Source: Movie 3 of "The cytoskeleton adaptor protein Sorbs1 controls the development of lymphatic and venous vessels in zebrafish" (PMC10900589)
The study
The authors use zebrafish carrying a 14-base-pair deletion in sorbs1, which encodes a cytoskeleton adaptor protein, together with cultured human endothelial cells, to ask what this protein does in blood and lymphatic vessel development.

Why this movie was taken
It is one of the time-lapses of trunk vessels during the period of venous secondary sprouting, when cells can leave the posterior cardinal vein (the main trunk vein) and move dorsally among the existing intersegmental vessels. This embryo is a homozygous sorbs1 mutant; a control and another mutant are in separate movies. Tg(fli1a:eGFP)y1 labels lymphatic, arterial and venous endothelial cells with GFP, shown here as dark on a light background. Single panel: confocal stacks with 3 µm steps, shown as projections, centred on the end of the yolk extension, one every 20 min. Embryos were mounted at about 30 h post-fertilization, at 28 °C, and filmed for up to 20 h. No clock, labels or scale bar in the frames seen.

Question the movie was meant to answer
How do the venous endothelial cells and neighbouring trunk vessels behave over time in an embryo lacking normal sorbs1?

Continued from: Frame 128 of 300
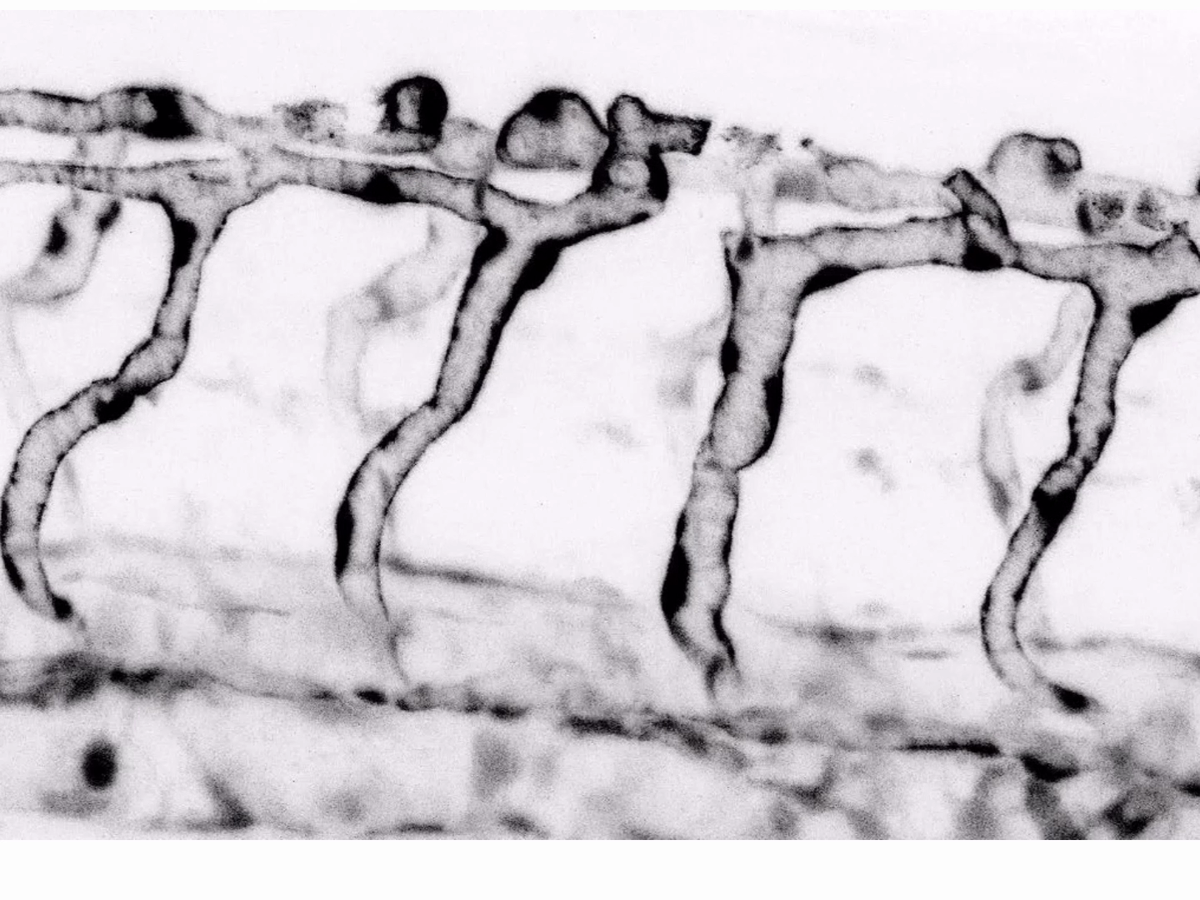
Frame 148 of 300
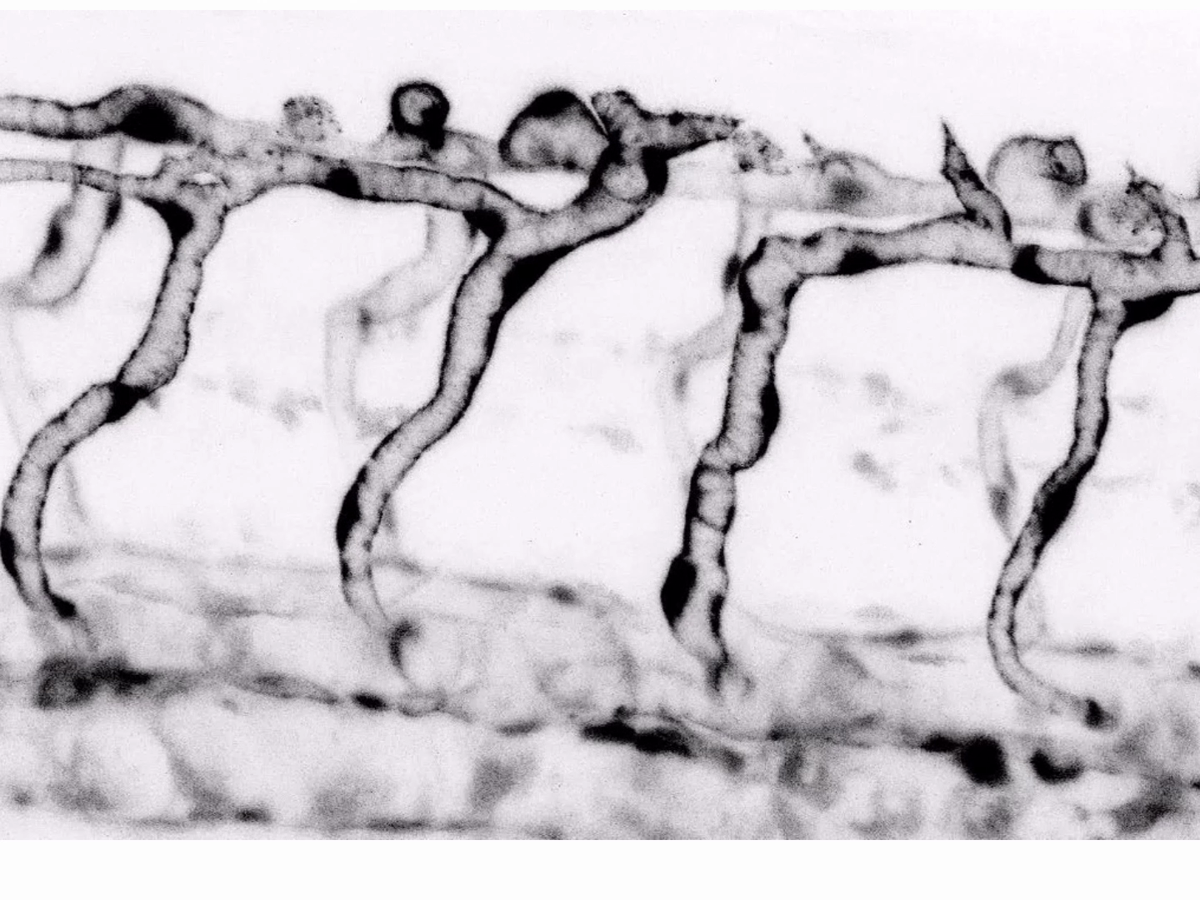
GFP-dense cells at the aorta–vein boundary now round up and bulge into the vein, away from the route of a secondary sprout. Two large bodies appear just in front of and below the fourth vessel's root and hang into the venous lumen. A dense cluster also lies between the second and third roots, and the one below the first persists; the isolated round cell returns to that cluster's underside, then is no longer distinct. In projection the vein roof and aortic floor overlap, so these may be venous cells rounding up to divide, or blood-forming cells leaving the aortic floor; without a marker I cannot tell. None moves dorsally.

The third vessel's reopened lumen narrows below its mid-height bend, and GFP-rich bands now cross it there. These are probably overlapping cell edges or folds as wall tension falls, though new septa are possible. The fourth narrows, then partly refills as its mid-height cell lengthens along the wall.

Dorsally, the second vessel's tip cell extends its arm into a longer, tapering process. The third answers with no protrusion: its top is now smooth and rounded, so the near-side gap persists. The bridge's process loses its hollow look and becomes a thin spike, exploring again rather than maturing into a cross-link.

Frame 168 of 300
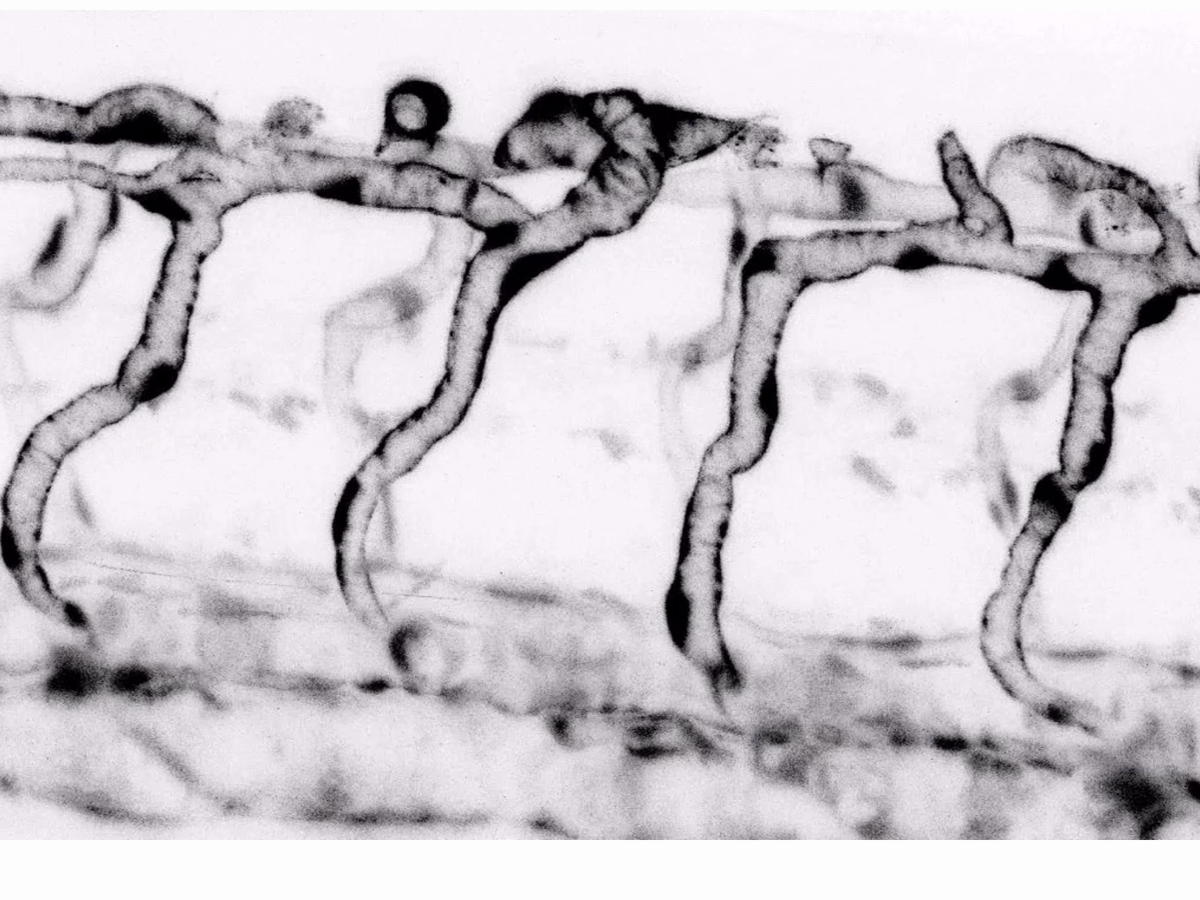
The fourth intersegmental vessel briefly loses its lower lumen, then rebuilds it. Its mid-height cell thickens across the tube, and the segment below collapses to a thread before refilling into a wider, pale-cored tube. The GFP-dense cell has meanwhile compacted into a short plug between two inflated segments. Because the lower segment refills beneath that plug, aortic fluid probably reopened it; falling pressure or cell contraction could explain the collapse. The third vessel's crossing bands largely disappear and its tube stays open, favouring folds or overlapping edges over new septa.

The two large bodies hanging into the vein below the fourth vessel vanish between consecutive stacks, and the cluster between the second and third loosens. They may have flattened, moved away or been released into the vein, but no dorsal sprout replaces them, so these were probably not sprouting cells.

Dorsally, left–right linking resumes. A new arched, pale-cored tube grows from the fourth vessel's top and joins the far side, and the second seems to rejoin it. The far dorsal vessel also raises a small, capped stub facing the second vessel's arm. The bridge's spike becomes blunt and hollow again, while the near-side gap persists.

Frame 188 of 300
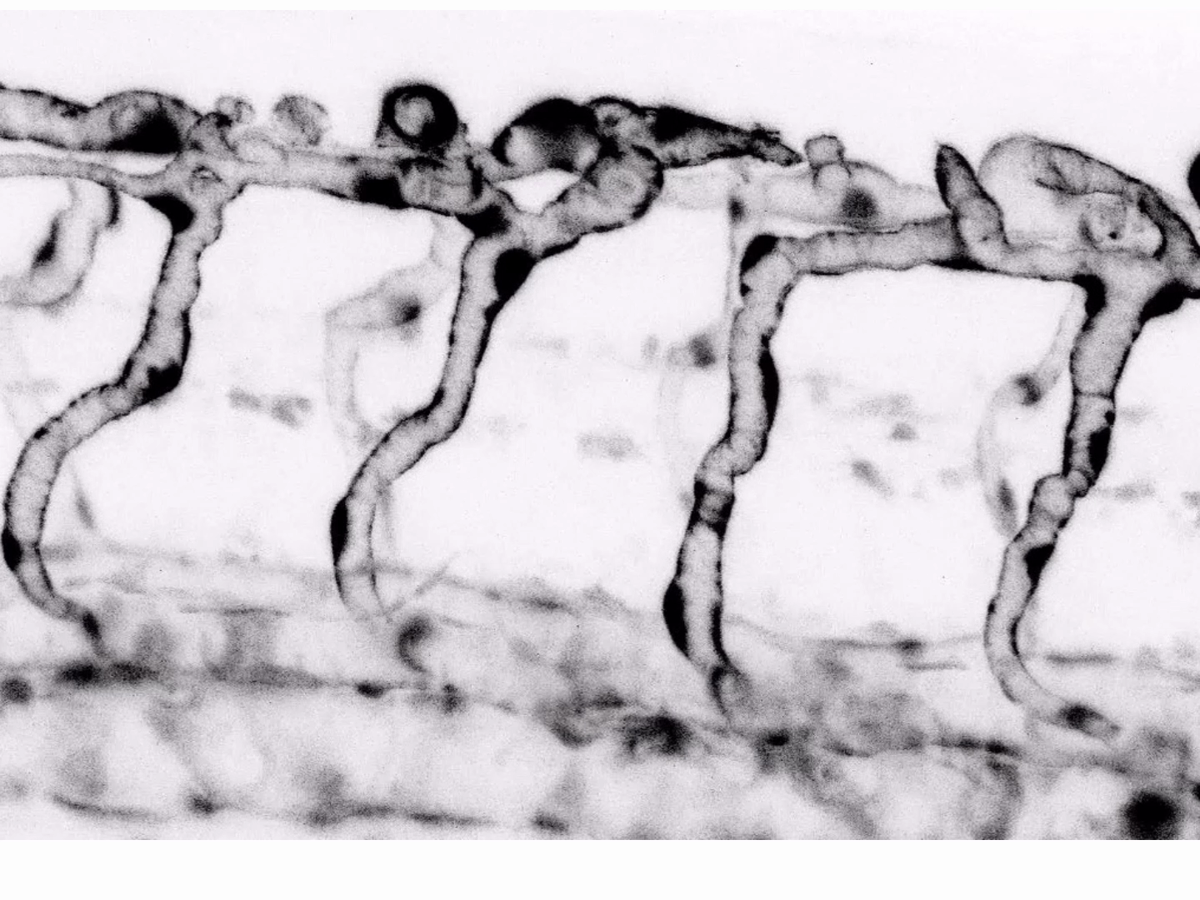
The cell plugging the fourth intersegmental vessel moves out of the way, and the lumen becomes nearly continuous again. Its GFP-dense body slides ventrally and flattens along the wall, leaving a narrow, pale-cored kink between widening segments. The blockage was therefore probably a cell body bulging inward, not a permanent partition. The third vessel reverses: dense material again crosses its waist below the bend. Recurrence at this site suggests a persistent weak point where cells overlap or meet, so my earlier preference for simple folds now looks less secure.

The second vessel's arm lengthens until its blunter, denser end nearly touches the hollow stub on the far dorsal vessel. That stub, not the smooth top of the third vessel, is the cell process answering it. The new arch from the fourth vessel to the far side holds. The bridge's process widens into a pale-cored stub with a dense tip.

Along the aorta–vein boundary, dense bodies shift and one compacts below the fourth vessel. A fine process becomes clearer near the second vessel's base, but its origin is uncertain and no cell body follows it, so venous sprouting remains unproven.

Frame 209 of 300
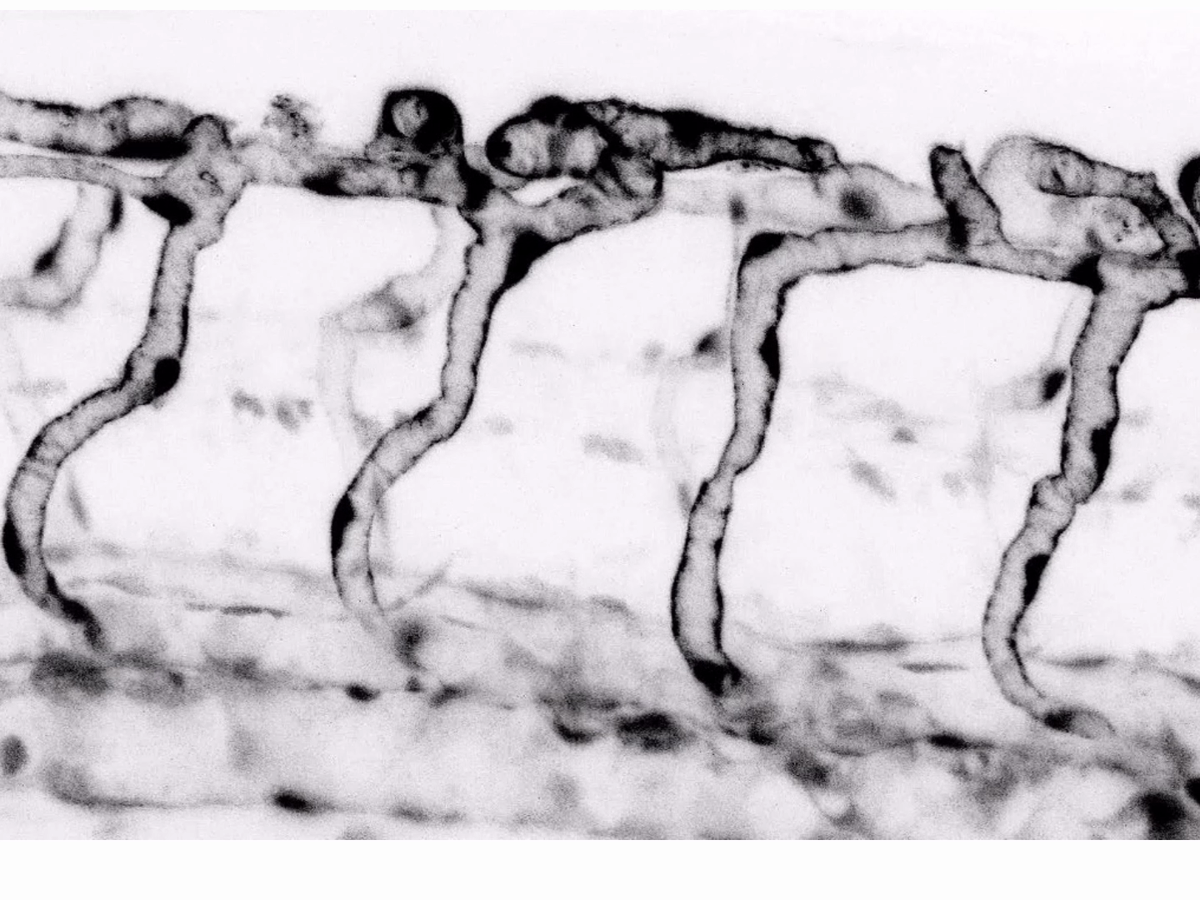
Part of the fourth vessel's contralateral partner is breaking down. A GFP-dense cell in its lower half splits in two and then into small bright fragments over about an hour, while the tube around it fades to a thread. This fits endothelial death with vessel regression, as in pruned zebrafish brain vessels (PMC6031709), though no death marker is shown. Some intersegmental vessels also regress at their aortic end when secondary sprouts are absent (PMC6737902), so a missing venous connection is one possible cause.

Dorsally, the second vessel's arm touches the far vessel's stub and fuses with its cap, making another left–right contact. Its arched loop balloons around a larger pale core.

In the third vessel, the dense material at the waist clears early, then thin bands return at the same place, which supports a persistent weak point rather than a fixed septum. The dense cell on its lower wall slides ventrally and becomes compact at the root. In other zebrafish vessels, arterial endothelial cells move and polarise ventrally, against flow, so this could be flow-guided, but flow is not visible here.

The first vessel's dense root cell stretches ventrally to the aorta–vein boundary. Its direction is wrong for a sprout leaving the vein, and no definite venous sprout emerges.

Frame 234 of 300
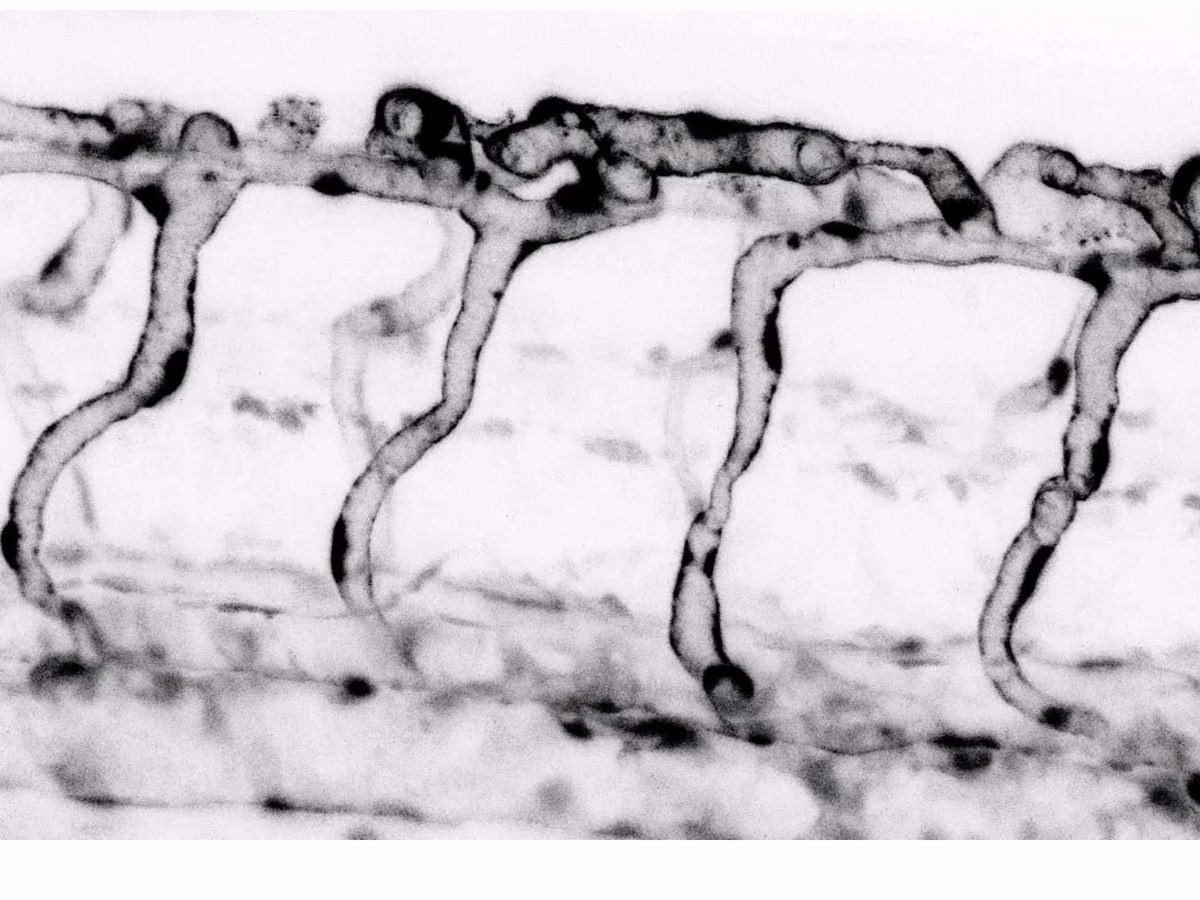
The second vessel's arm secures two joints. At its new contact with the far dorsal vessel, a GFP-rich ring appears and widens by more than half. In other zebrafish work, meeting sprouts form such a junctional ring around a new luminal pocket (PMC8380458), so this is probably an opening link, although GFP marks cell edges rather than junctions.

From beside that ring, a thin process spans to the stub on the bridge between the third and fourth vessels. The stub sharpens and leans toward it, and the contact thickens into a narrow, partly pale-cored tube as a dense cell body settles in the stub. The near-side gap is thus closed, bypassing the third vessel's smooth top. Both sides probably formed a junctional contact first, with lumen following; whether it is open throughout is unclear. Mutant cells can therefore anastomose both across the midline and along their own side.

The second vessel's upper dense cell moves into its dorsal branch. The third vessel's base opens into a rounded, pale-cored pocket while dense material again pinches its recurrent waist. The first vessel's solid root becomes a short hollow one meeting the aorta–vein boundary, which could be aortic or venous. The contralateral fourth vessel does not rebuild its lower half, and no definite venous sprout emerges.

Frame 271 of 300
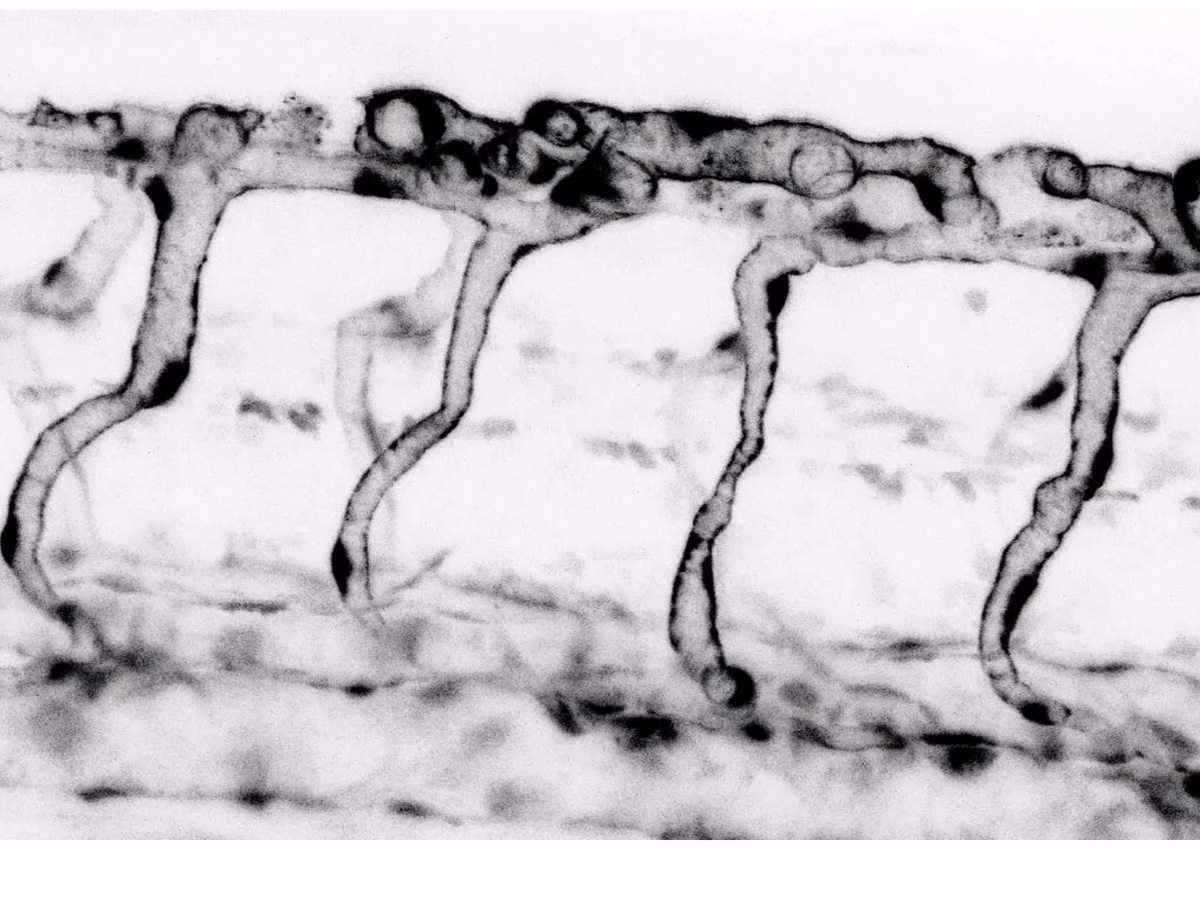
Both late dorsal joints have held and matured. The ring where the second vessel's arm meets the far vessel keeps widening, and the narrow link down to the third–fourth bridge widens into a pale-cored curve as the GFP-dense cell that filled it flattens along the inner wall. Lumen is therefore probably passing through the joints, so mutant endothelium can stabilise some contacts.

At the second vessel's top, the loop breaks into smaller ring-like lumens. A compact cell there spreads into a dense wedge with a fine dorsal process, gradually filling much of the open space beside the loop. This fits continued rearrangement of the plexus, exaggerated by overlap in projection.

In the fourth vessel, the mid-height kink opens into a continuous lumen. The third narrows late, its upper tube losing about a fifth of its width, with beaded walls and dense material again at its recurrent waist, as if pressure had dropped.

The first vessel's hollow root now looks forked, and its posterior wall runs into dense cells at the aorta–vein boundary. This could be a venous connection, but I saw no cell climb from the vein to make it. Rounded outlines become clearer above the vein between the third and fourth bases. They could be emerging venous cells, but I cannot trace any of them moving dorsally.

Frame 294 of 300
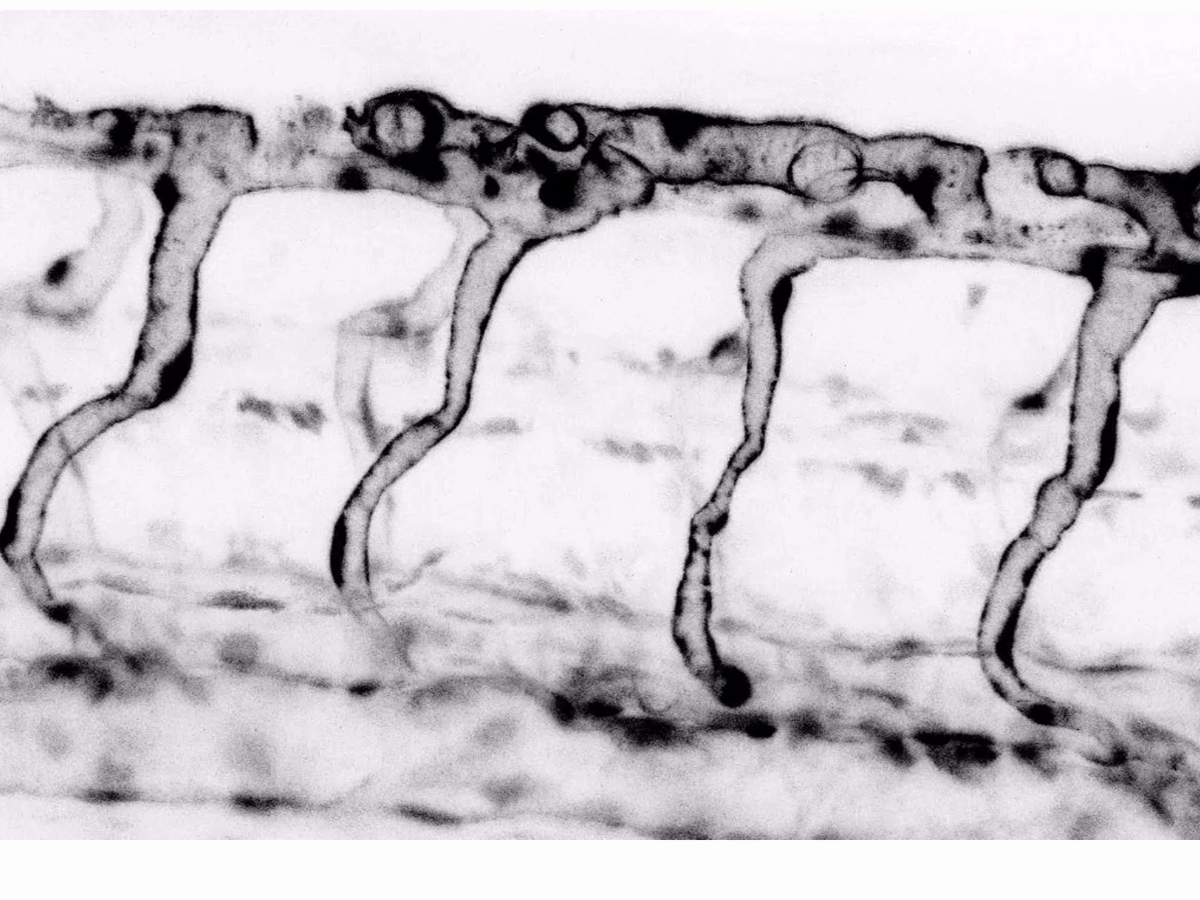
The third and fourth intersegmental vessels are remodelling their roots in opposite directions. At the third's base, the rounded pale pocket shrinks to a crescent, then disappears as its GFP-dense cell compacts into a solid knob. The lumen above stays narrow and becomes a beaded tube crossed by bands, as expected if the inlet closed and pressure fell, though active contraction would look similar. The pocket was therefore not a lasting opening. In embryos that lack secondary sprouts, some intersegmental vessels show comparable lumen collapse and even detach from the aorta (PMC6737902), so this may be regression. The fourth vessel stays open, and the small pale pocket beyond the dense cell at its base lengthens into a tube running toward the axial vessels. It probably opens into the aorta, but projection cannot exclude a link to the vein.

Dorsally, the near-side joint and the left–right ring both hold. The second vessel's dense wedge resolves into a compact cell body beside a wider pale lumen, so that cell was probably only temporarily crowding the plexus.

The rounded outlines above the vein fade without moving dorsally. The static specks along the midline do not crawl or send out processes, so I do not count them as parachordal cells. Near the movie's end I still see no definite secondary sprout, although the first vessel's forked root could hide a venous connection.

